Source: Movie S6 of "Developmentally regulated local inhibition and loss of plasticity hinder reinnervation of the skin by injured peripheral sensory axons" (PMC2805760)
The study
The authors use a femtosecond laser to cut sensory axons, or to destroy a whole trigeminal ganglion, in live zebrafish embryos and larvae at different ages. They then image how injured and uninjured axon endings in the skin of the head behave.

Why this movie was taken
It appears to belong to the ganglion-ablation experiment. Every cell of the left trigeminal ganglion is ablated at 78 hpf, and uninjured axons from the opposite ganglion are followed. Confocal projections, dorsal view of the head, anterior up; the left half is the denervated side. Trigeminal neurons carry a fluorescent sensory-neuron reporter, shown in red (GFP and RFP versions were used; which one is unsure). Single panel, 13 frames, no printed clock or scale bar; frame interval not stated.

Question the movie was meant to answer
What do the branches of uninjured trigeminal axons do over time when the opposite ganglion has been removed at this age?

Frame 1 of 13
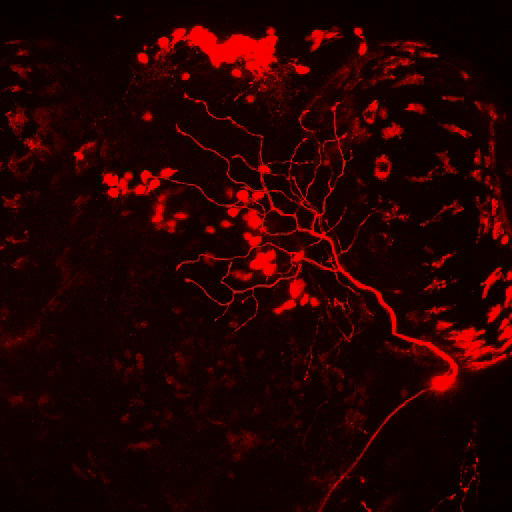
A trigeminal sensory neuron on the right side of the head is spread across its skin territory, ready to be tested for whether it will take over vacant skin. Its soma sits behind the right eye. A thin process runs posteriorly, probably the central axon carrying signals to the hindbrain, while a thick peripheral axon runs forward and toward the midline before splitting into many fine branches. In zebrafish larvae such branches lie between the two layers of the epidermis (PMC3101194), where their free endings detect touch and harmful stimuli.

From earlier work in zebrafish, the two ganglia divide the head skin between them because their axons repel one another on contact (contact repulsion reviewed in PMC9596160), and young axons cross the midline further when one ganglion is missing. The experiment asks whether uninjured axons can still do so after ablation at 78 hpf.

The arbor itself is continuous, and several branches already end somewhat past the midline estimated from the two eyes. No labelled ganglion or arbor is evident on the left, which fits ablation, but with so few neurons labelled this does not prove it. A faint beaded thread does lie in the left anterior skin, and more beaded fragments lie behind the arbor on the right. These could be debris of degenerating axons, or thin axons imaged at the edge of focus. The rounded cells in the anterior head and the patches around the eyes are probably other reporter-expressing cells or autofluorescent pigment cells. Growth cannot be judged from one frame.

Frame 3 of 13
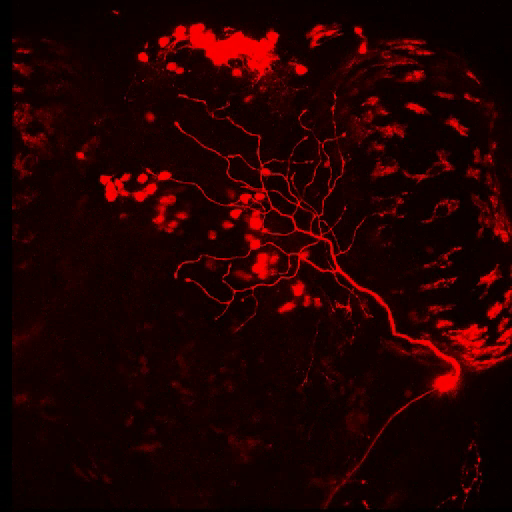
The uninjured neuron is still remodelling its fine endings, but it is not advancing as a whole into the opposite side. On its most anterior midline-directed branch, a short side twig sprouts, and one branch beside the right eye lengthens forward. Near the approximate midline, a more posterior tip extends slightly but bends toward the tail instead of continuing across, while the two anterior midline-directed tips barely move. The branch at the left cell cluster begins to show a fine tip beyond those cells. A faint twig near the eye is too dim and broken to tell retraction from a shift in depth.

This probing is probably actin-driven at the tips, with microtubules stabilising the trunk and main branches, which keep their layout. The modest response suggests that vacant skin, if present, is not prompting rapid invasion so far.

Around the arbor, the beaded fragments behind it become sparser and the beaded thread in the left anterior skin dims. This would fit clearance of axon debris, but a change of depth could do the same. The cells over the eye change shape more than the axon does: one ring-shaped cell becomes irregular. They may be pigment cells, but their identity and any link to denervation remain unclear.

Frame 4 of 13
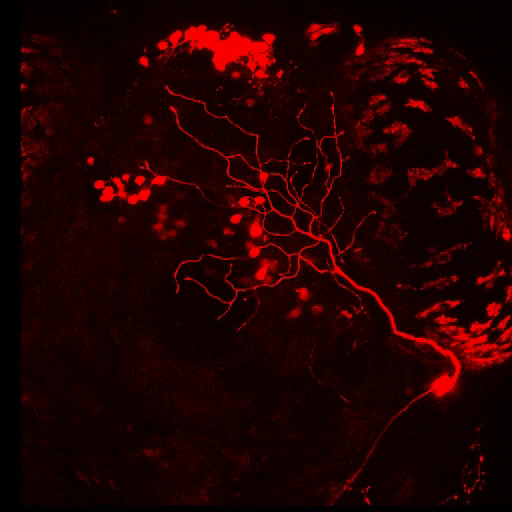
The uninjured neuron now lengthens several branches at once while its trunk and branch points hold still, so growth is concentrated at the free endings. The two most anterior midline-directed branches both extend, one forward and slightly leftward, the other almost straight forward. The first becomes about a fifth longer and the second about a third, after almost no change over the two previous intervals. The branch running to the small cell cluster on the left pushes a short forked tip beyond those cells. A more posterior ending continues toward the tail. These tips lie past the approximate midline, so the neuron gains some ground on the denervated side, but mostly along the body axis rather than deep into it. Surrounding cells and the framing of the head change abruptly too, so more time may have passed here than between earlier frames.

The side twig on the most anterior branch has broken down to dots while its parent tip grew, so the earlier gain was transient. Probably actin-rich tips probe the skin and only some extensions are stabilised by microtubules. Missing repulsion from left-side axons could permit this growth, but ordinary growth with the enlarging head could look the same. The beaded fragments behind the arbor and the beaded thread on the left have now largely gone, as cleared debris would be, though focal depth may account for that.

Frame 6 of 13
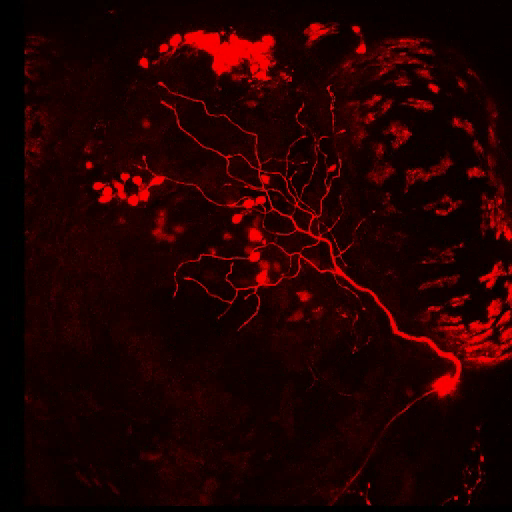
The uninjured neuron keeps adding length at its two most anterior midline-directed endings, which creep forward and leftward in small steps. The leading one now ends in a slight swelling, perhaps a growth cone. Its neighbour, which had been heading almost straight forward, bends toward the denervated side. That turn is what missing repulsion from left-side axons would allow, but one turn over so short a distance could also be ordinary wandering. The ending beyond the left cell cluster and the tailward-bending ending gain very little.

Beside the right eye, the branch that runs laterally from the trunk thins over its outer part until only a faint strand and an isolated dot mark its former tip. It may be retracting, but a shift in depth could also dim it. The forward-running branch on that side still gains a little length. The trunk and main branches remain continuous, so any loss is local pruning rather than degeneration. A posterior branch looks brighter along a stretch seen before, so this is probably not new growth. Overall, the neuron is making modest gains at selected tips, not invading the left side broadly.

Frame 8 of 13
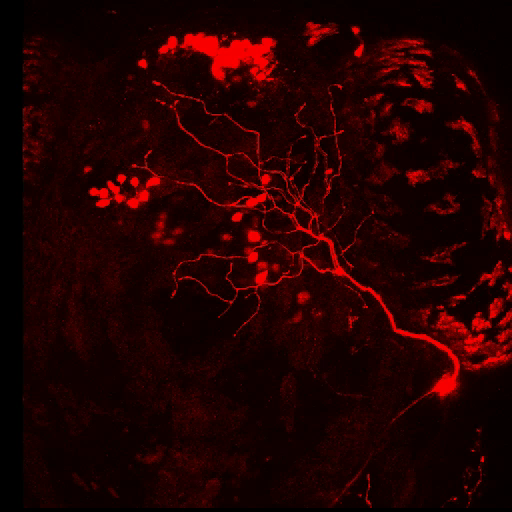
The neuron continues to probe with its free endings rather than invade the left side. The leading anterior ending gains a little ground, partly within the small drift of the head. Its neighbour now forks at the bend it had made: a short stub points forward, while the leftward-turning end carries on toward the denervated side. That end looks beaded here, but it was continuous before, so the break is more likely focal depth than a new twig. A short streak lies beside the leading branch without joining it, so it need not belong to the axon. At the left cell cluster, a leftward arm of the ending is clearer, and the forward arm is longer. A posterior ending reaches its sister branch, or overlies it at another depth; in wild-type embryos such contacts are usually followed by retraction or turning away (PMC9596160), so whether it withdraws would be informative.

Elsewhere, a tailward tip lengthens slightly, the forward branch by the right eye hooks toward the eye, and a twig in the middle of the arbor lengthens, so tips are growing on the neuron's own side too. The eye-side branch I thought might be retracting is again traceable to its old tip, so it probably only dimmed. A gap near the base of a forward branch and the fainter central axon may likewise reflect focal depth. Overall, local exploration without wide takeover suggests limited responsiveness at this age.

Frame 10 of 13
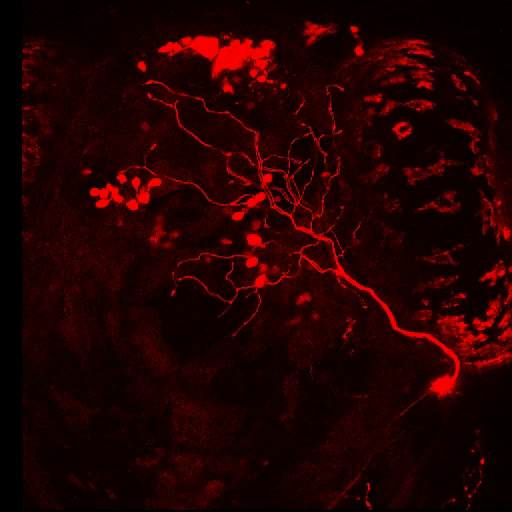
The neuron is still extending its free endings into the denervated side, but only by short distances. The two leading anterior tips both move left. The leftward end of the second is continuous again and now lies close to the first, while the forward stub at its bend stays short. The neuron is thus extending the turned end and not the stub, a choice among tips that microtubule entry could support, though nothing here reports it. The leftward arm at the left cell cluster lengthens and curves down to those cells, while its forward arm gains less. The streak beside the leading branch is gone; it was too detached to count as a retracting spur.

The posterior ending still abuts its sister without clear withdrawal, so there is no visible repulsion; the two may simply lie at different depths.

Several fine stretches break up, including the eye-side branch, a loop beside the trunk and the link to the posterior branches. Those posterior branches stay intact beyond the gap, and the eye cells change appearance too, so a shift in imaged depth is likelier than pruning. Selective growth at a few tips shows that the neuron remains plastic, but without a broad takeover.

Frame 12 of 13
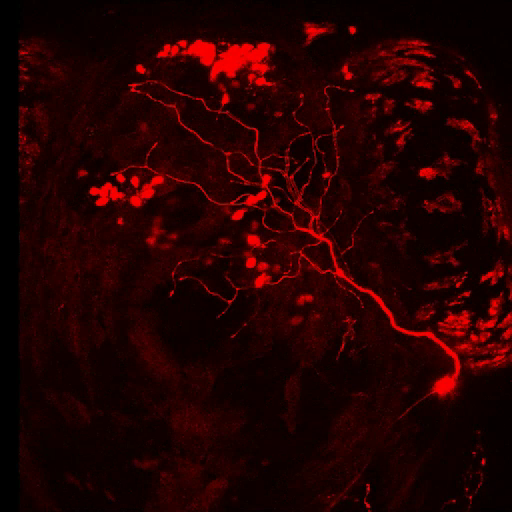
The neuron keeps pushing its leading endings into the denervated side. The two most anterior tips both move left by more than the head's small drift, and they converge until they touch or overlap. The forward stub on the second is no longer distinct, so its leftward end is now the only path. The leftward arm at the left cell cluster also extends past its earlier bend, over the cells, while its forward arm hardly changes. Growth is not confined to vacant skin, because the hooked branch near the right eye lengthens toward that eye. This makes general arbor growth a real alternative to a specific response to lost repulsion.

Sister branches in these neurons normally repel on contact (PMC9596160), so the new meeting of tips is notable, but a projection cannot show whether their membranes touch. The posterior ending still shows no withdrawal.

A bright rounded cell from the anterior head reaches toward the leading branch with a thin process that crosses or touches it, and another bright cell behind the arbor stretches tailward. They could be pigment or immune cells; nothing here identifies them.

The loop beside the trunk and the eye-side branch are continuous again, supporting the earlier depth explanation; stretches of the posterior branches now dim, but their tips stay in place. The neuron remains plastic, but its advance is still local.

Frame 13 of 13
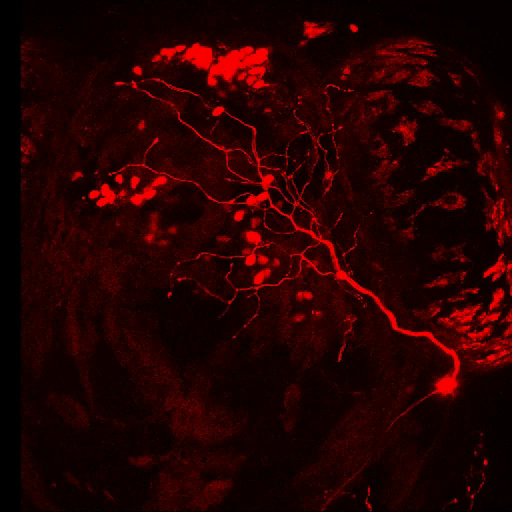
The neuron ends the movie still advancing at one leading point: a process now extends left of the place where the two anterior tips met, by clearly more than the head's drift. The meeting therefore did not stop growth there, although I cannot tell which branch sent it out, or whether the membranes touched. The stretch of the more anterior branch next to the meeting point dims, which could be the start of withdrawal or a shift in depth. Further back on that branch, the rounded cell that had reached toward it now lies over it, and the branch continues on both sides.

At the left cell cluster, the neuron's leftward arm hardly gains, while its forward arm ends in a small swelling, perhaps a growth cone. Posterior branches are traceable again, so their earlier gaps were not pruning. One of their twigs again ends close to a sister branch, as it did at the start, so this is a recovered view and not a new contact. Stretches beside the eye fade instead, probably out of focus.

Over the movie, a stable trunk supports selective tip growth into the left side, without broad takeover. Traced from fixed branch points, the leading anterior branch becomes nearly twice as long and its neighbour more than twice, so these endings are far from static. The narrow reach fits limited responsiveness after ablation at 78 hpf, but without an unablated control, ordinary arbor growth remains possible.

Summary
The trigeminal sensory neuron on the right receives touch information through a branched peripheral axon in the head skin and probably relays it through a central axon to the hindbrain. Its trunk and main branch points hold their layout in all 13 frames, while its free endings keep growing, turning and sometimes retracting; the frame interval is not stated. By frame 4, both leading anterior endings and the branch at the left cell cluster have lengthened, in a step large enough that more time may have passed there. The second anterior ending turns toward the denervated side by frame 6, puts out a forward stub at the bend by frame 8, and then extends only its leftward end. The two endings converge by frame 12, and a process extends beyond their meeting place in frame 13. From fixed branch points, one branch nearly doubles in length and the other more than doubles. The cluster branch gains a leftward arm, whereas posterior endings gain little ground leftward. Actin-driven probing with microtubule support for selected branches could explain this pattern. Most brief gaps later recover, favouring depth shifts over degeneration. Beaded fragments outside the arbor, including a faint thread on the left, fade by frame 4 and may be axon debris.

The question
The movie answers this partly. If the left ganglion was ablated at 78 hpf as described, this opposite neuron keeps its established arbor and extends selected endings past the approximate midline, without broadly filling the left side. Its leading tip goes from roughly a quarter to nearly two-thirds of the way from the estimated midline to the left eye (frames 1 and 13), but along a narrow path. Growth toward the right eye and tailward turning show that extension is not restricted to vacant skin. A companion movie of the same study looks very different: axons on the left break into debris, and many axons from the intact right ganglion then spread across much of the left side. Its age is not given in the file, and it labels the whole ganglion, so it is only a loose comparison. Limited responsiveness also agrees with the later report that undamaged neighbours do not sprout into skin denervated after arborization is complete (PMC3101194). One neuron, an unknown time and no unablated control cannot separate a weak response to lost repulsion from ordinary arbor growth. The next two movies in file order show single neurons being cut, and no cut is visible here, so the ganglion-ablation identity is likely but not proven.

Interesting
1. Two anterior sister endings meet, and growth continues beyond that place (frames 12–13), without clear withdrawal. In wild-type embryos, contact usually makes a peripheral axon retract or turn away (PMC9596160). Self-repulsion may be weaker at this age, or the endings may cross at different depths. Confidence is high in the overlap, low in contact. Faster, finely sectioned membrane imaging would test this, alongside younger neurons.

2. One ending turns, forks and then keeps only its leftward end (frames 6–12), while the forward stub stays short and is lost. Selective microtubule entry or a local skin cue could favour one tip. Confidence is moderate in the change, low in the mechanism. Imaging labelled actin and microtubule plus ends, then locally perturbing microtubules, would test it.

3. Anterior and cluster endings advance leftward more than posterior ones (frames 1–13). Local skin cues or remaining unlabelled axons could cause this regional difference, or it may be one neuron's chance variation. Confidence is moderate in the pattern, low in the cause. Mapping many arbors with all sensory axons and skin cells labelled, with and without ablation, would test it.

